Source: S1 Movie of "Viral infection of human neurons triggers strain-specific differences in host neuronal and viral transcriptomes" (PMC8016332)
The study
The authors infect human SH-SY5Y neuroblastoma cells, terminally differentiated into neurons over 18 days, with one of three HSV-1 strains (F, KOS or McKrae). They compare host and viral RNA, viral proteins and cell shape between strains and over time.

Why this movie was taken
It is the mock-infected control for a set of four time-lapse movies; the other three show cells infected with each strain. These cells received virus-free neuronal differentiation medium for 1 h with gentle rocking, then fresh warmed medium, in a 35 mm dish coated with extracellular matrix. Single panel, transmitted light (the paper calls it brightfield), 20X, in a stage-top incubator; no fluorescent marker, so grey levels do not report any molecule. The paper refers to neuronal cell bodies and to the long processes projecting from them, called neurites. One image every hour for 24 h (25 frames). No clock or scale bar in the frames.

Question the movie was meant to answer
Without virus, what do the cell bodies, the neurites and the contacts between cells look like over 24 h, and how much, if at all, do they change or move?

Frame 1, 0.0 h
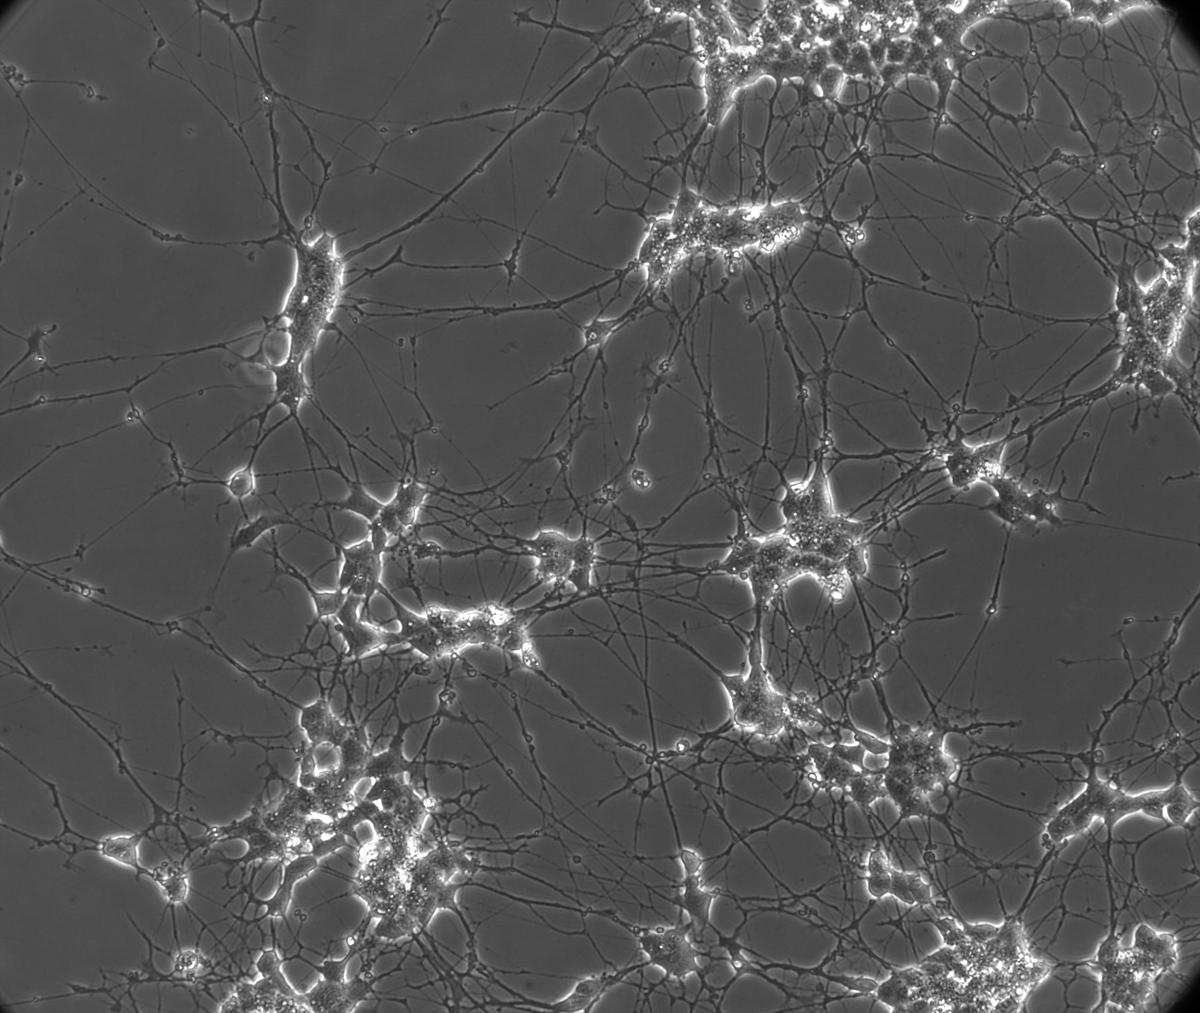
Differentiated SH-SY5Y neurons have sorted themselves into clusters of cell bodies joined by a web of neurites, the arrangement expected when adhesion between somata competes with adhesion to the coated dish. In differentiated neurons generally, microtubules support the neurites and carry motor-driven cargo along them, while actin drives growth cones and branching at the tips. HSV-1 exploits that same transport and later disrupts the cytoskeleton and cell adhesion, so these mock-treated cells set the baseline: how much somata, neurites and contacts shift when only medium has been changed.

At the start the culture looks established and largely healthy. Somata are packed into flattened islands and cords with smooth, well-anchored margins, and only scattered rounded, refractile cells or fragments, probably dying cells or debris, lie on them or among the neurites. Many neurites run nearly straight between islands, some bundled into thicker cables, which suggests they are under tension; others branch and end freely on the matrix. Small beads along some neurites may be varicosities, clustered cargo or early local degeneration; a still image cannot separate these. Nor can transmitted light show whether the contacts are synapses. Whether the islands hold their positions or pull together is what the coming hours will test.

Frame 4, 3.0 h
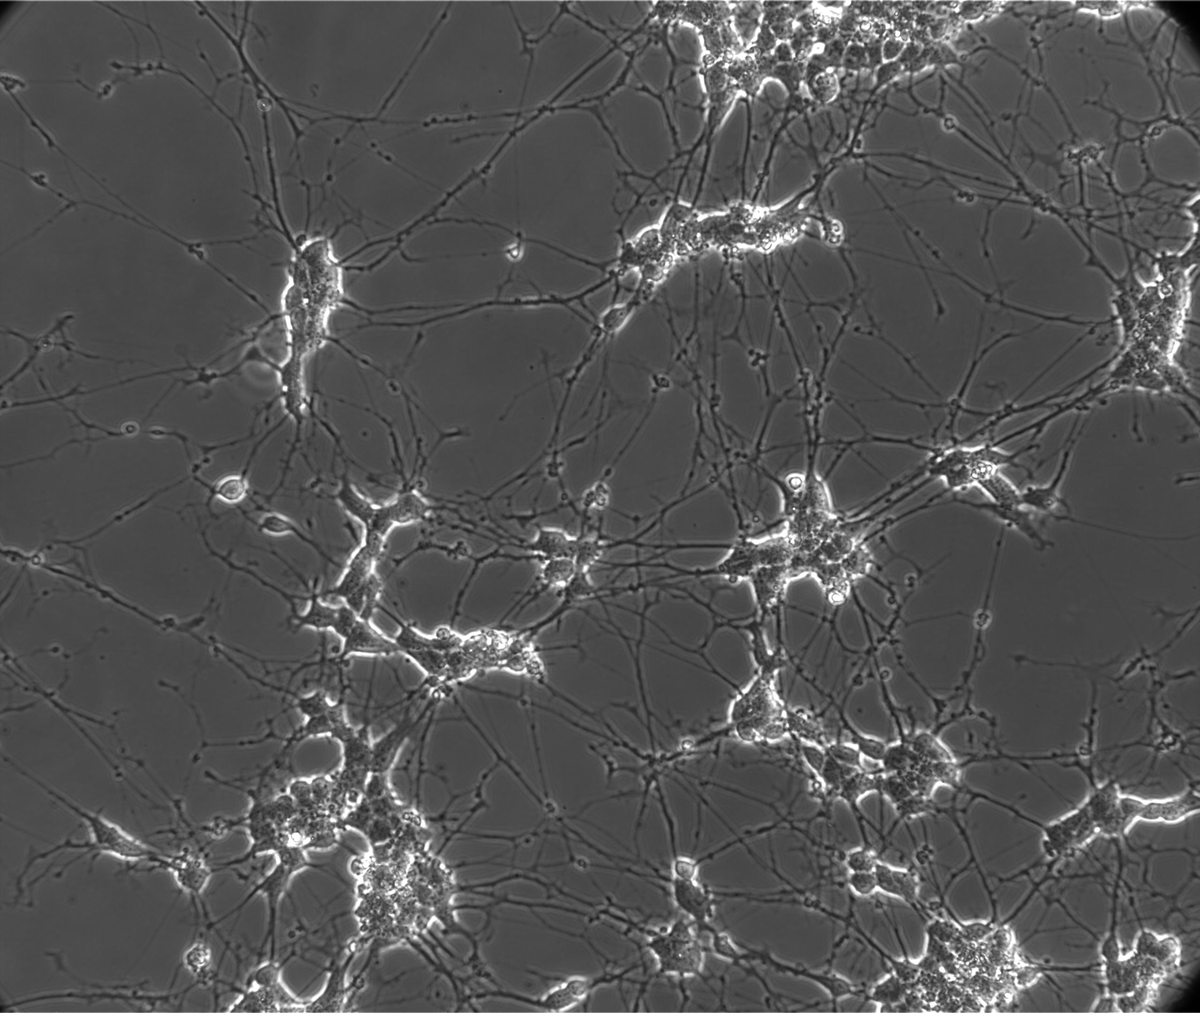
The neurons are remodelling within a network that keeps its overall layout: the islands stay roughly where they were, while somata inside them slide and draw together. The change is clearest in the large lower cluster, where a loose, spread arm gathers over three hours into a rounder mass and the gap beside it opens into a smooth-edged hole. Actomyosin contraction and cell–cell adhesion are probably outpulling attachment to the matrix here. Individual somata also become easier to distinguish in several islands, consistent with rounding, though a small focus change could contribute.

Contacts are changing too. By 3 h, a thick, tapered extension spans from this cluster toward the L-shaped chain of cells above it, and neurites elsewhere shift or rebranch while the main cables persist. A flat, isolated cell near the chain shortens into a compact spindle within the first two hours yet stays attached. Without virus, then, local retraction and soma movement already belong to the baseline, possibly heightened by the medium change.

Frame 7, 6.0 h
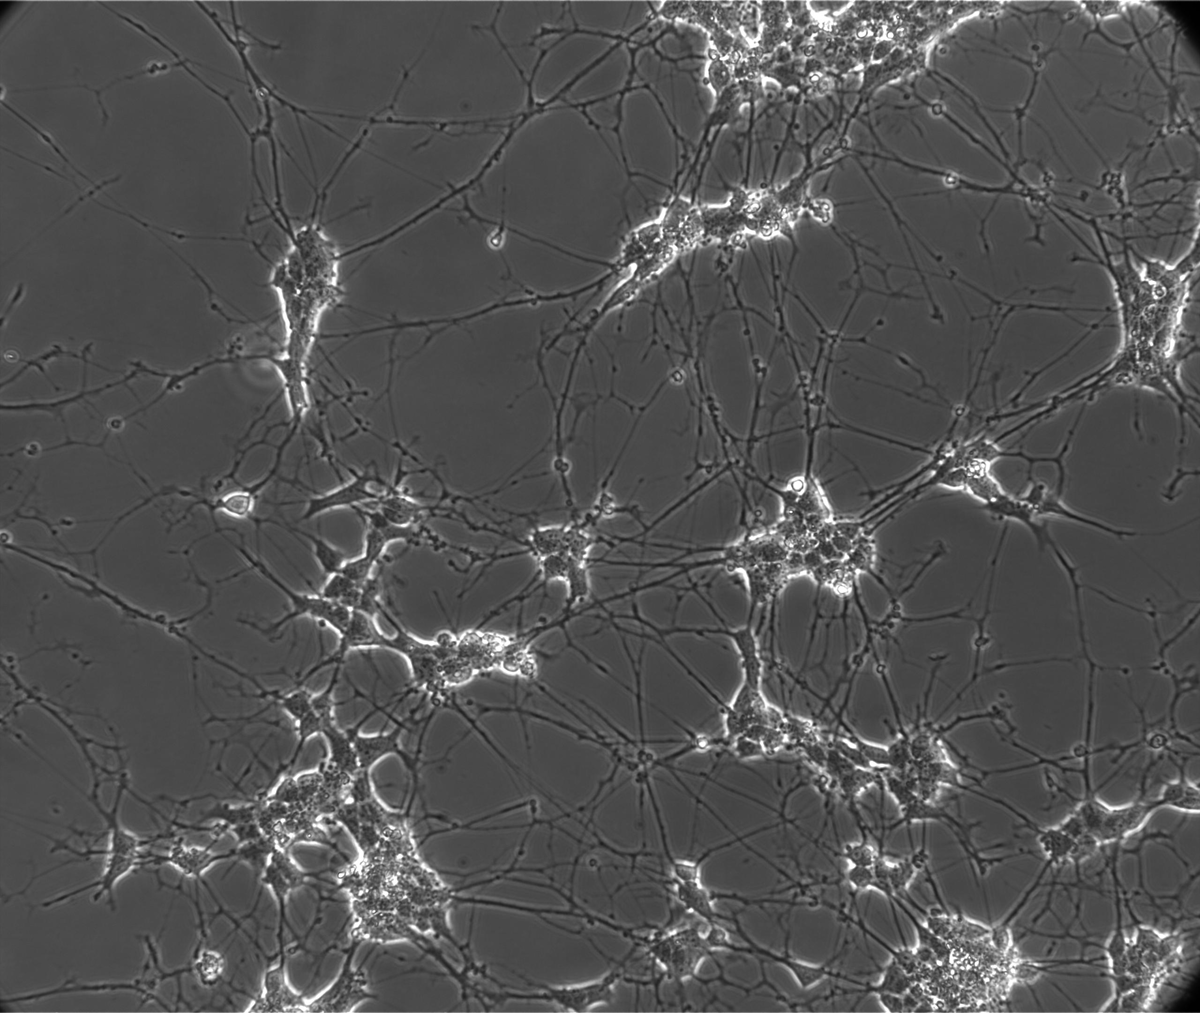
The neurons keep moving one at a time while the islands hold their places, so this is traffic within a stable network more than collapse. The compact spindle cell beside the chain stretches toward it by 4 h and lies against its edge by 5 h. It probably pulled itself along existing neurites, with adhesion to neighbouring somata holding it there. At the chain's upper end, another cell flattens and extends an arm over the dish, so spreading accompanies compaction.

The contacts prove reversible. The thick extension reaching from the large lower cluster toward the chain withdraws by 4 h to a short, blunt cell, although thin neurites still cross the gap. The cluster's smooth-edged hole opens into a shallow notch in its margin, while another forms beside the retracted cell and a gap widens inside the cluster itself by 6 h. Left of the cluster, a bipolar cell shortens at 4 h, then extends processes along a new axis. Such recovery argues against toxicity as the cause of these retractions and suggests ongoing cytoskeletal remodelling.

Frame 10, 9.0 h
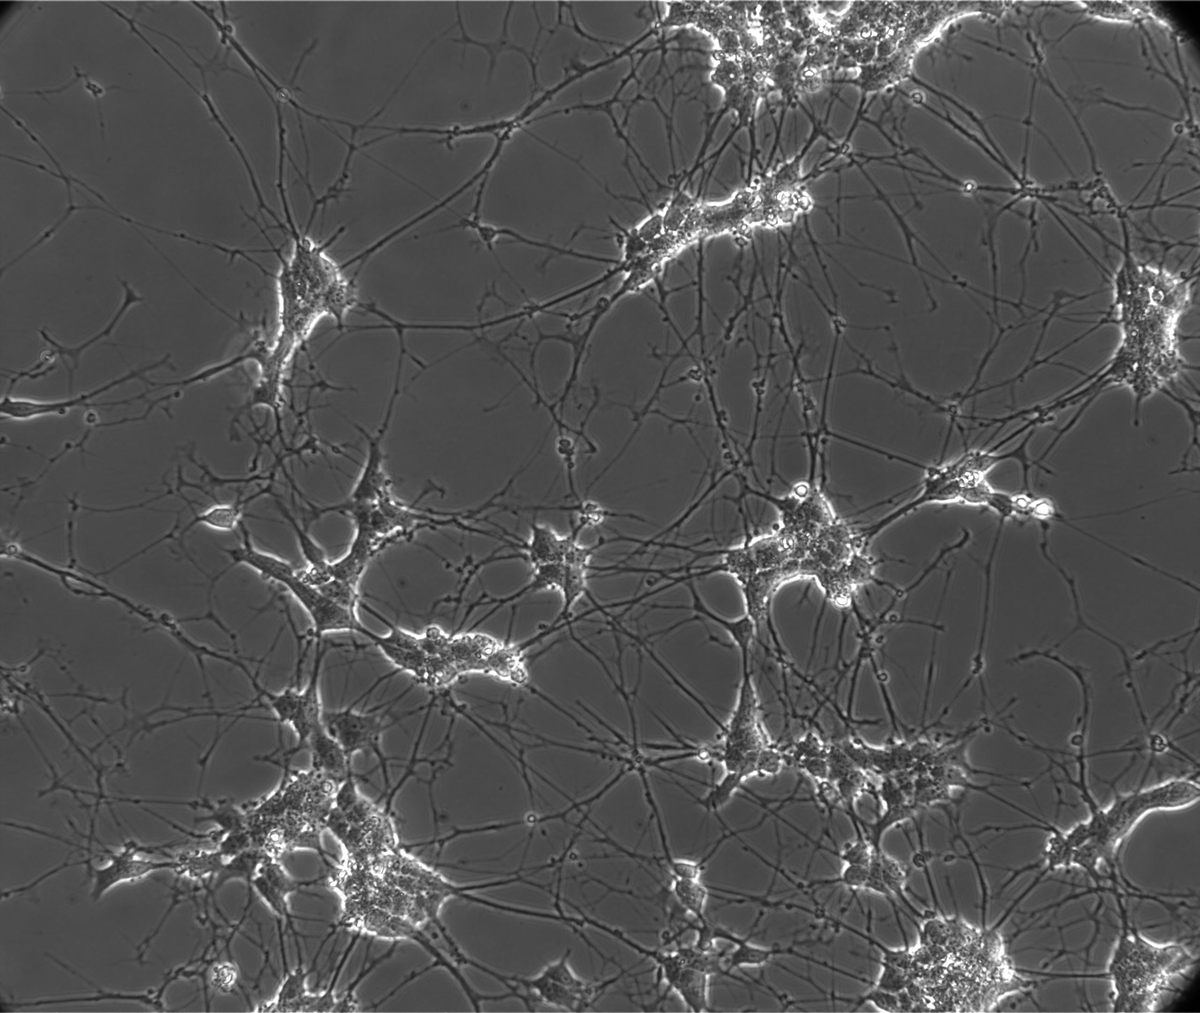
The neurons now redistribute between neighbouring islands, compacting some contacts and stretching others. In the large lower cluster, somata smooth out the notch in the upper margin by 8 h, but the gap inside the cluster stays open and by 9 h has a rounded edge; the link to the cell chain above narrows to a thin strand. The central island likewise draws up a smooth, concave margin, and its stalk to the island below thins around a single soma; such arcs suggest contractile tension held between adhesive anchor points. The island nearest the right-hand edge pulls in its upper arms.

Extension continues too: a soma appears along a neurite cable at the left edge and elongates by 9 h, probably using it as a track. The bipolar cell beside the large cluster shortens again, then re-extends.

One change is abrupt. Between 8 and 9 h, at the outer tip of the small island right of the central one, a flat cell with a long process becomes two refractile, rounded bodies. Retraction, early death or division of a residual cycling cell are all possible; later frames may decide.

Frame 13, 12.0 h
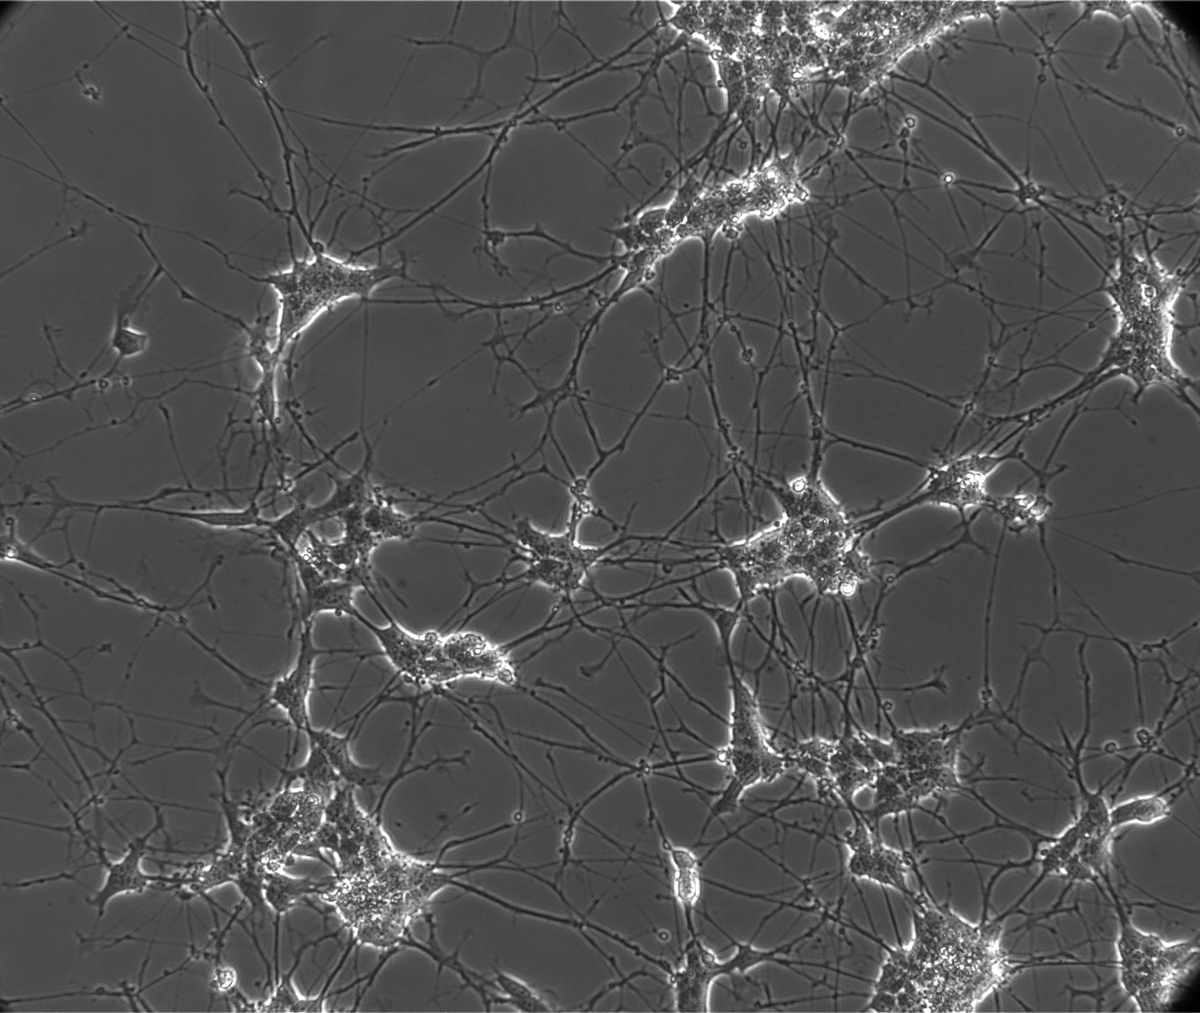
The neurons keep trading attachments, and most shape changes reverse or end in a new contact, as expected of living cells with an active cytoskeleton. The bright, compact bipolar cell left of the chain flattens by 10 h, then lies as a long spindle against the chain by 12 h, a process trailing the other way. The soma at the left edge advances along its cable at 10 h, leaves it by 11 h, and shortens into a compact body with one process, so the cable was probably a guide, not a fixed tether.

Islands reshape too. The upper-left one spreads an arm along the cable toward the cord, the elongated island near the top of the field. The central one fills its concave margin, and the large cluster's hole narrows to a slit. By contrast, the lower-right island's long arm, still stretched at 10 h, has shortened to a blunt process by 11 h, probably after losing its far anchor. Low in the field, two adjoining somata draw away from the group below by 11 h, leaving a thin stalk.

The two rounded bodies dim into an irregular, still attached clump; re-spreading or fragmentation both fit, and division remains unproven.

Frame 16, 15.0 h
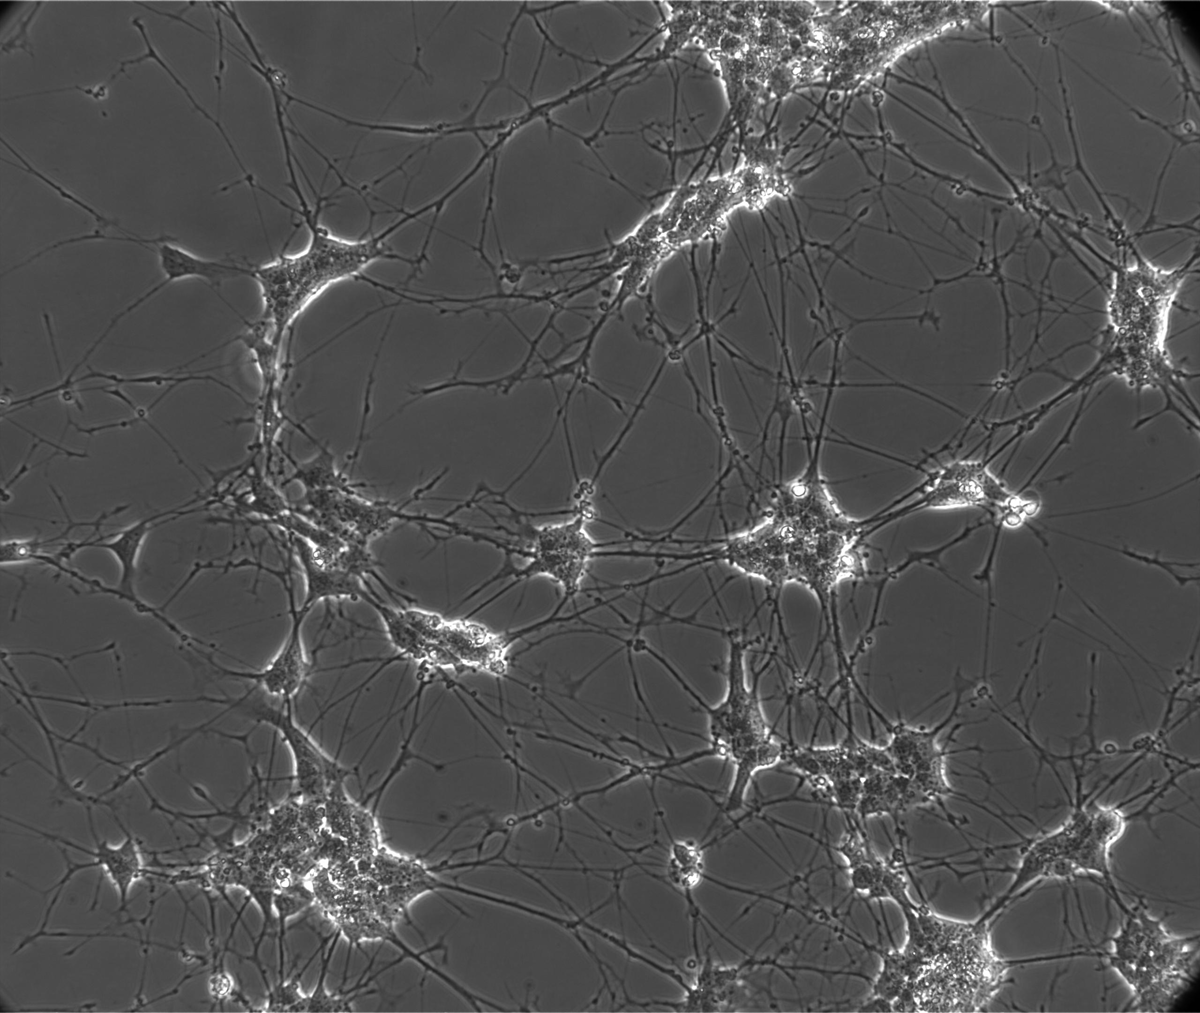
The neurons keep exchanging partners while the islands tighten, so compaction and single-cell migration run side by side. The compact soma that left the cable elongates by 13 h and reaches the upper-left island by 14 h, where a thick process joins the two. That island's tail meanwhile extends down to the chain and meets it by 14 h, so two separate groups become linked. The spindle cell does the opposite: it shortens at 13 h, puts out several processes at 14 h, and by 15 h has left the chain for the left-edge cable.

The large lower cluster largely closes its slit while a cell stretches from it back toward the chain. The small island left of the central one rounds up, its cables to the central island straight, probably under contractile tension. Below the central island, a soma withdraws its thick stalk, leaving thin neurites.

Not every change reverses. The two adjoining somata low in the field, smooth-edged at 12 h, shrink into a lumpy, refractile clump by 13 h and stay so. The two bodies that rounded up right of the central island brighten again and by 15 h form at least three refractile spheres. This fits blebbing and death better than division, which should yield two cells that flatten again. Scattered cell loss may therefore belong to the uninfected baseline.

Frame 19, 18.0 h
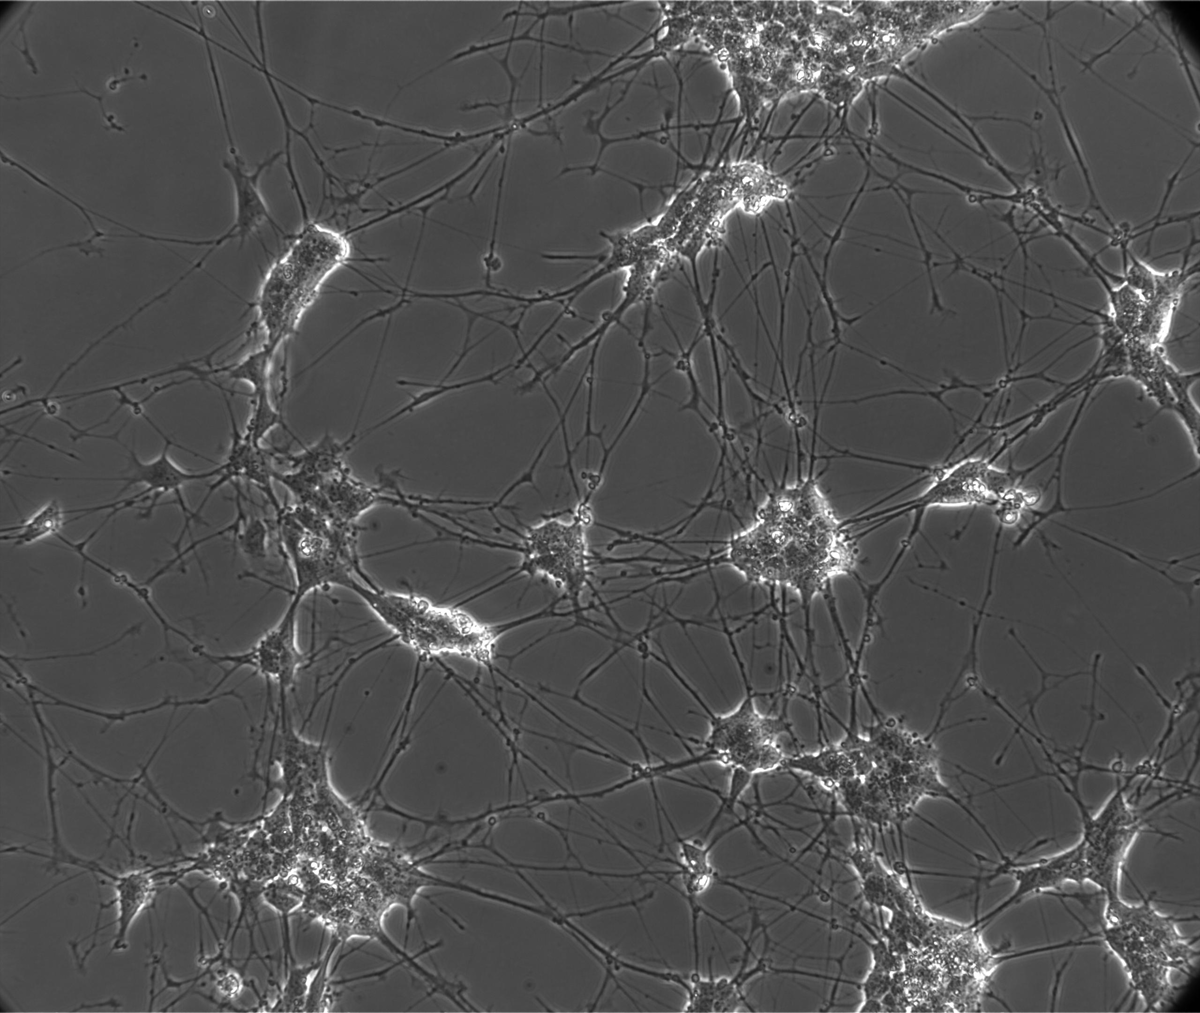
The islands are contracting in some places and re-spreading in others, so the neurons show no uniform drift toward collapse. The upper-left island keeps its arm toward the cord through 17 h, then within an hour draws up into a smooth, thicker sausage. This suggests that anchors let go and tension already held by actomyosin shortened it; thin neurites still run toward the cord. Its recently joined soma separates and by 18 h sits on neurites above it. Below the central island, the stalked group rounds up more gradually.

The lower-right island does the reverse: its blunt end re-extends from 16 h, and a thick bridge joins it to the island below. A flat, growth-cone-like ending beside the central island turns by 17 h, and by 18 h a straight neurite reaches the small island to the right. The wandering spindle cell, if correctly tracked, re-contacts the chain.

The refractile spheres persist without obvious spread to neighbours, so any cell loss remains local.

